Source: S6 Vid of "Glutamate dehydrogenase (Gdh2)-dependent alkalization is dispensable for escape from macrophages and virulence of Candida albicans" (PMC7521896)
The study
The authors ask what amino acid breakdown and ammonia release by the fungus C. albicans, in particular through the mitochondrial enzyme glutamate dehydrogenase (Gdh2), do to the pH around the fungus and to its behaviour with macrophages, comparing wildtype with gdh2-/- mutants.

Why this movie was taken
It is the wildtype half of a pair (the other shows gdh2-/-). Live wildtype fungal cells (PLC005) were labelled with the pH-sensitive dye pHrodo Red, coated with anti-Candida antibody and added to unlabelled RAW264.7 mouse macrophages, 3 fungal cells per macrophage, in HBSS (pH 7.4) at 37°C and 5% CO2. One panel: grey is DIC (transmitted light); pHrodo is overlaid in a rainbow intensity scale (blue appears to be low, through green and yellow to red, high). pHrodo is brighter at more acidic pH; focus also affects brightness. 20X objective; frames nominally 2 min apart; printed clock 0 to 218 min. Scale bar 50 µm.

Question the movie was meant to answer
What pH do wildtype fungal cells experience over time when cultured with macrophages, and how do the fungal cells and macrophages behave meanwhile?

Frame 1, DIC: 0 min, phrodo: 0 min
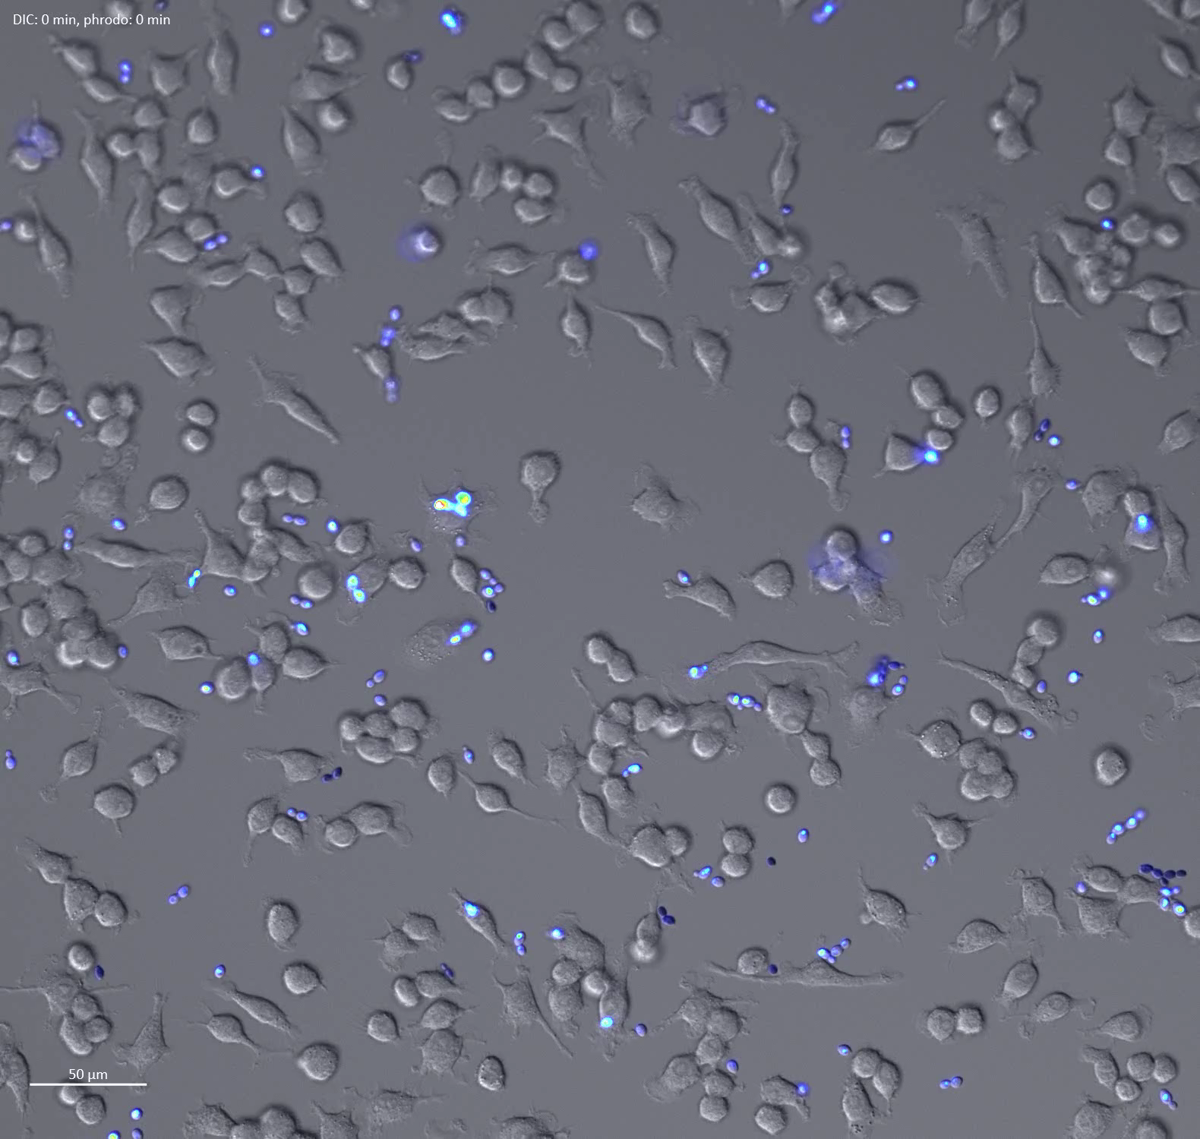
Opsonised *C. albicans* yeast are meeting RAW264.7 macrophages, and most fungal cells still sense a near-neutral environment. The antibody coat should engage macrophage Fcγ receptors, driving actin-based engulfment. In phagosomes generally, fusion with endosomes and lysosomes delivers V-ATPase, which pumps in protons, along with hydrolases. pHrodo bound to the fungal surface should therefore brighten as the compartment acidifies. Against this, wildtype fungus can break down amino acids, with Gdh2 releasing ammonia from glutamate; ammonia that captures protons could raise the pH. The movie tests whether that happens inside the phagosome, or whether acidity persists, and whether hyphae form either way.

At time zero the fungi are compact ovals, singly, as budding pairs or in small clumps, with no evident hyphae. Many lie free or against macrophage margins, with low pHrodo signal. A few associated with macrophages are brighter, notably a cluster on one spread cell left of centre, so uptake and acidification have probably begun there, although uneven dye loading, clumping or focus could contribute. The macrophages look intact: some are rounded and grouped, others elongated with ruffled edges and thin protrusions, as expected of adherent cells able to probe for prey.

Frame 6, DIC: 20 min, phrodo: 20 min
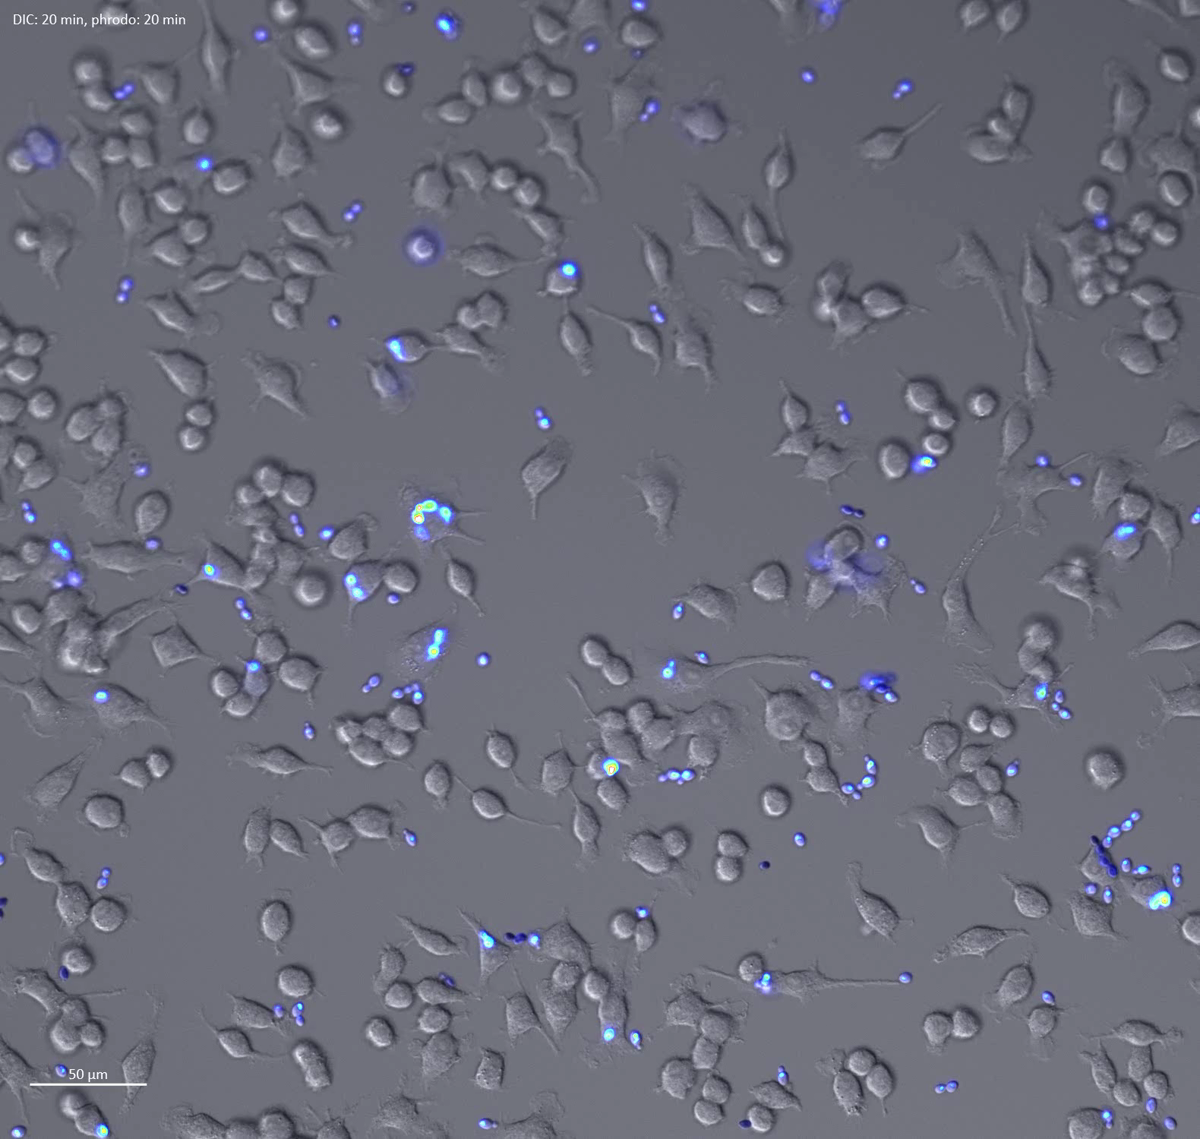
Macrophages are capturing yeast, and some of their phagosomes are now acidifying. In the central macrophage group, a fungal cell that was dim at the cell margin through the first 8 minutes now lies over a macrophage with strong pHrodo signal. That is consistent with engulfment followed by proton pumping; no frames cover 8 to 20 minutes, so the switch took at most about 12 minutes. Beside the lower-right clump, yeast that were already fairly bright at a macrophage's tip at time zero are now gathered over it and brighter, and the spread macrophage left of centre now holds more fungi. Focus shifts during this interval, but free yeast in the same frame stay dim, so focus alone is an unlikely explanation.

Acidification is uneven: many yeast attached to macrophages are still dim, probably because they are outside or in young phagosomes. Where signal is high, any ammonia from Gdh2 is not visibly cancelling acidification so far, although intensity gives no absolute pH. The fungi remain yeast-shaped with no clear hyphae, and the macrophages keep changing shape and look intact.

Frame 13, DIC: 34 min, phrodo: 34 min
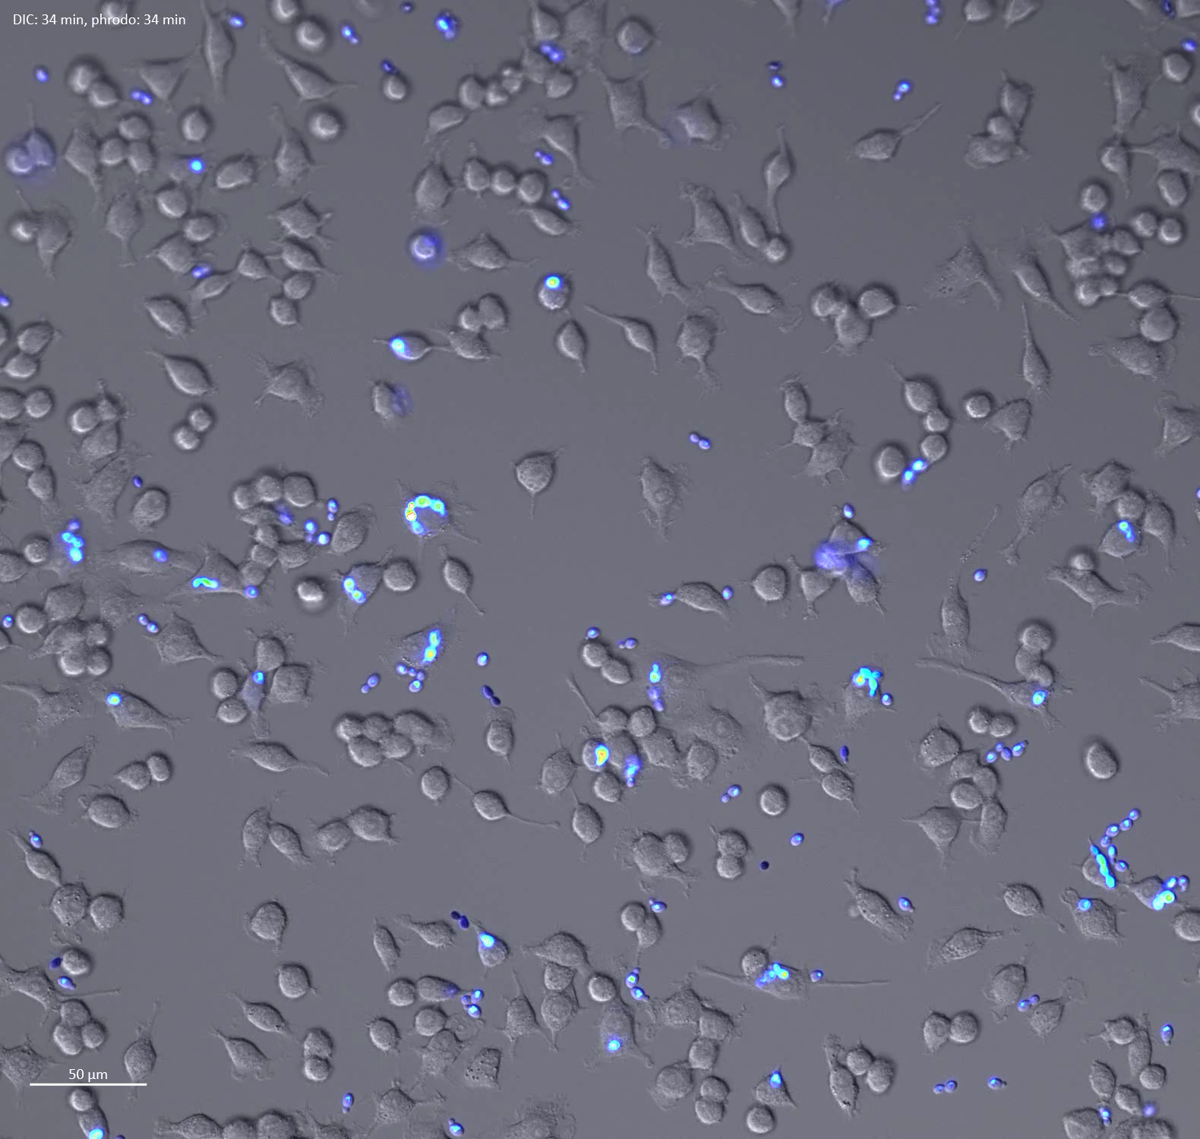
Phagosome acidification is spreading to newly captured yeast, and individual compartments switch quickly. On the macrophage near the lower-right clump, a row of very dim fungi brightens between 20 and 24 minutes while the chain of yeast beside it stays dim. A cluster on a macrophage right of centre stays mostly dim until 26 minutes, then is bright by 30. Neighbouring yeast acidify almost together, probably because they share a phagosome or were sealed in at about the same time; proton pumping then takes over within minutes. Contact alone is not enough: one chain touching a macrophage appears to drift off, still dim.

Phagosomes that were acidic earlier, including those in the spread macrophage left of centre, remain bright, so Gdh2-derived ammonia is not visibly neutralising them over these 14 minutes. No hyphae are clear, but pHrodo marks the original wall, so new germ tubes would probably be unlabelled and would have to be seen in DIC. Macrophages remain intact and motile.

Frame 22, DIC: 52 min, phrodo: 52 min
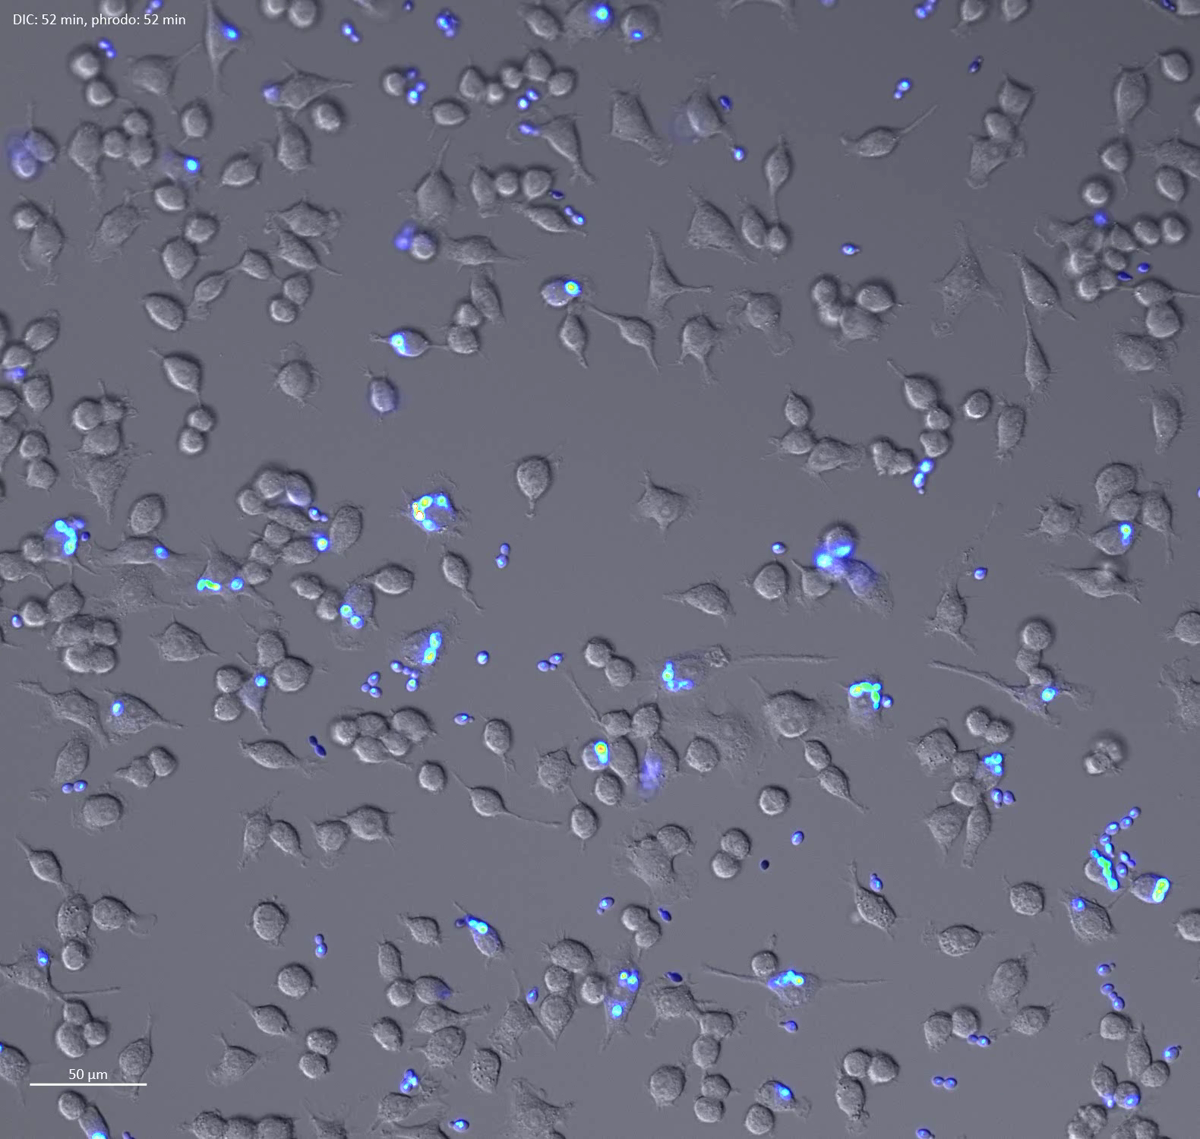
Macrophages are now adding second catches to phagosomes that are already acidic. In the lower-centre group, a macrophage holding one bright yeast draws in a dim chain from its upper edge between 34 and 46 minutes, and by 52 minutes the new arrivals are bright too. The long-tailed macrophage at the centre gathers a trailing chain into a compact, brighter cluster by about 42 minutes. Delivery of proton pumps to each new phagosome probably sets this lag.

A clump just outside a macrophage with bright prey stays dim throughout, supporting enclosure, rather than dye loading, as the trigger. Phagosomes acidic before 34 minutes remain bright, so Gdh2-derived ammonia still shows no net neutralisation. One pair in the central group fades only as it blurs, so focus is the likelier cause.

No hyphae are clear. Two rounded macrophages without visible prey become two-lobed, probably dividing.

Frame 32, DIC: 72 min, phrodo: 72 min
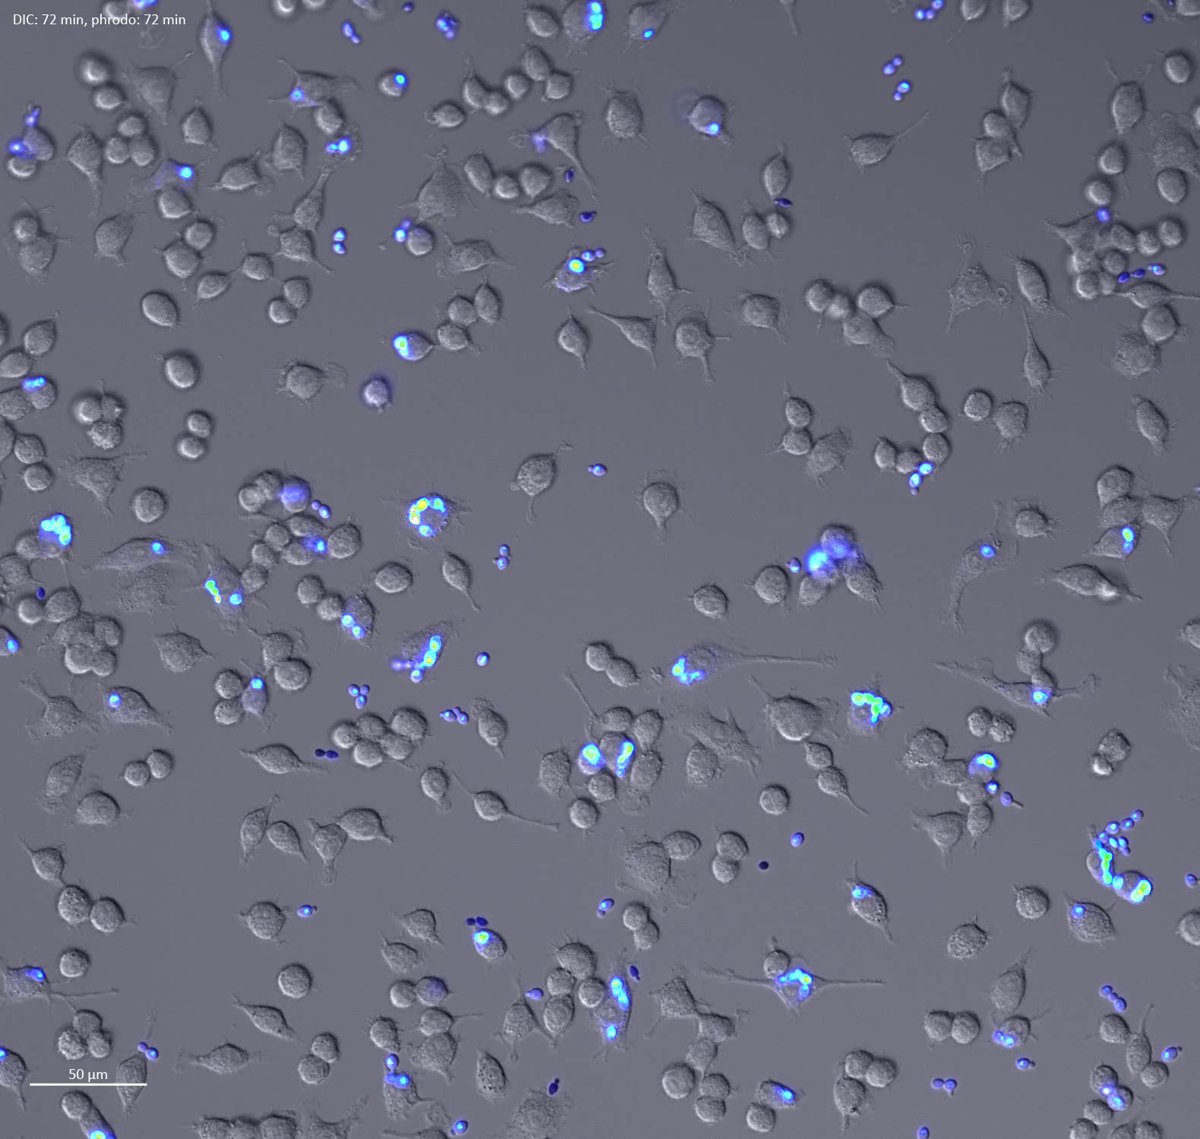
Fungi outside macrophages are starting to filament, while macrophages keep converting attached yeast into acidified cargo. A pair beside a macrophage right of centre carries a short, narrow outgrowth by 56 minutes. A free doublet near the spread macrophage left of centre, the one with a ring of bright yeast, shows one outgrowth by 60 minutes and one on each cell by 72. These carry little dye, as expected of new wall, and are probably germ tubes rather than buds. Their mother cells are still dim, so the switch begins outside an acid compartment; in other work neutral pH and 37°C favour it (PMC3953444).

On the elongated macrophage just left of the lower-right clump, a yeast stays dim at the upper tip through 58 minutes, then lies within the cell outline and is brighter by 60–62. One cell of the pair right of centre brightens at a macrophage's edge by 72 minutes while its tube-bearing partner stays dim. Changes this quick suggest that phagosome sealing and V-ATPase delivery, rather than first contact, set the timing.

The chain in the central group that faded as it blurred is sharp and bright again by 62 minutes, supporting focus over a rise in pH. The ring has been bright since time zero, so any Gdh2-derived ammonia is not producing sustained net alkalinisation there; proton pumping may simply outpace it.

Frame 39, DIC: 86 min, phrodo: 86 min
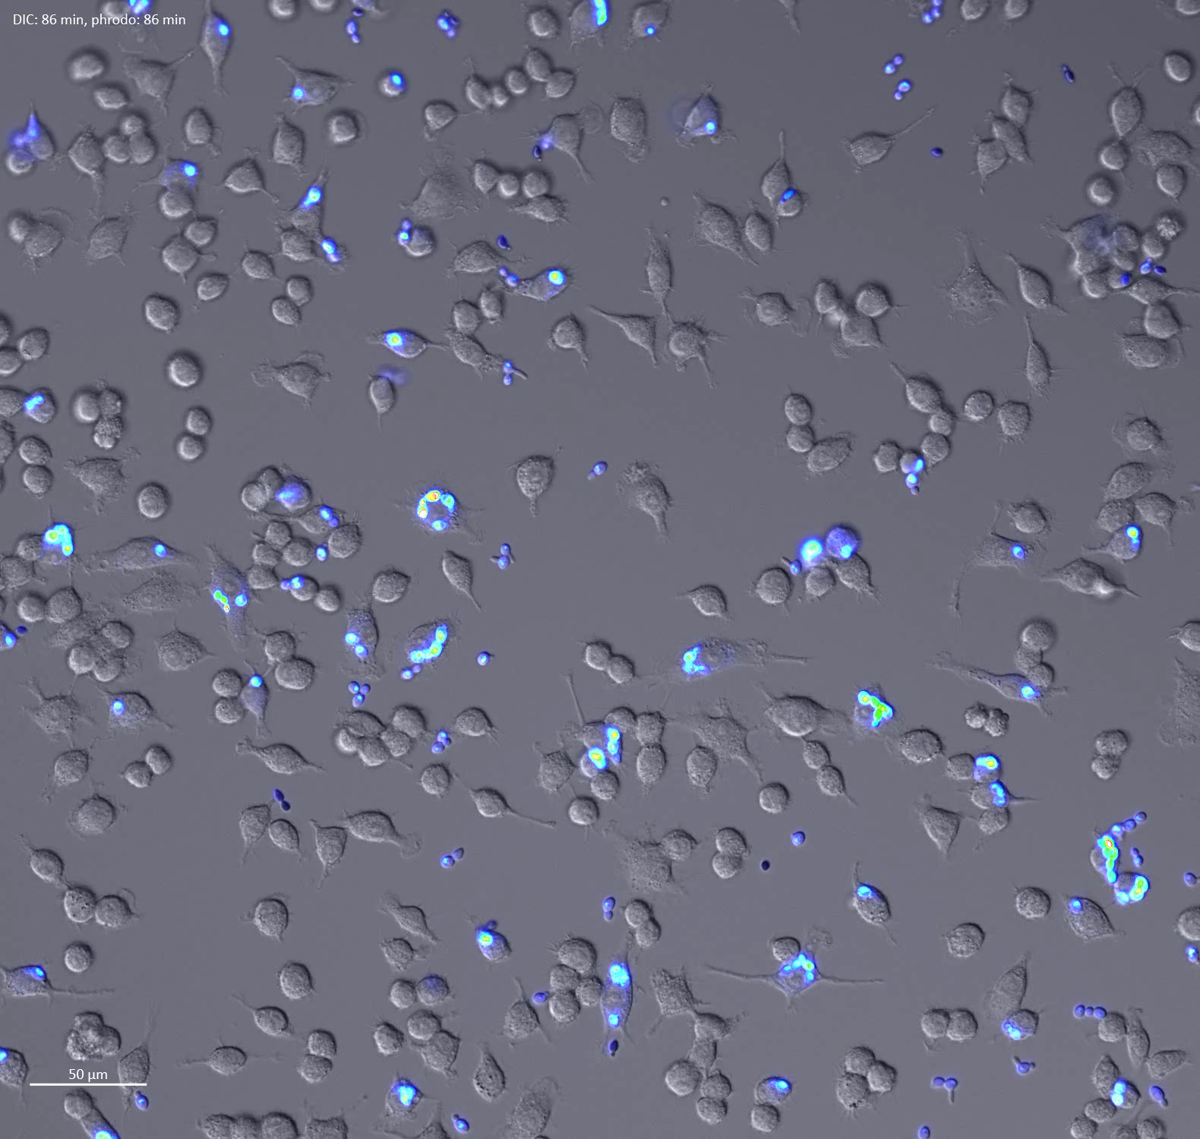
Macrophages are still hunting and acidifying wildtype yeast, and they are now also meeting fungi that have germinated. In the upper left, an elongated macrophage reaches a small fungal group by about 78 minutes, then draws it back along its body as pHrodo brightens. Right of centre, the pair with a germ tube, dim at 72 minutes, is drawn against its macrophage from about 76 minutes. Its signal begins to rise by 84–86 although the tube still seems to project.

Capture can stall: a macrophage in the upper centre loses contact with dim yeast by 76 minutes, then stretches back to them by 84. They remain dim while its internal yeast stays bright. The macrophage with a ring of yeast also keeps strong signal, so fungal ammonia is still producing no visible net neutralisation there.

A dim pair that drifts into view beside another upper-centre macrophage by 80 minutes already carries an unlabelled germ tube of about 6 µm; the macrophage's ruffled edge reaches it by 84–86 minutes. The free doublet near the ring extends its two outgrowths and a single yeast below it starts one, so they are germ tubes. Their new wall lacks dye. Hyphae forming inside macrophages remain unclear.

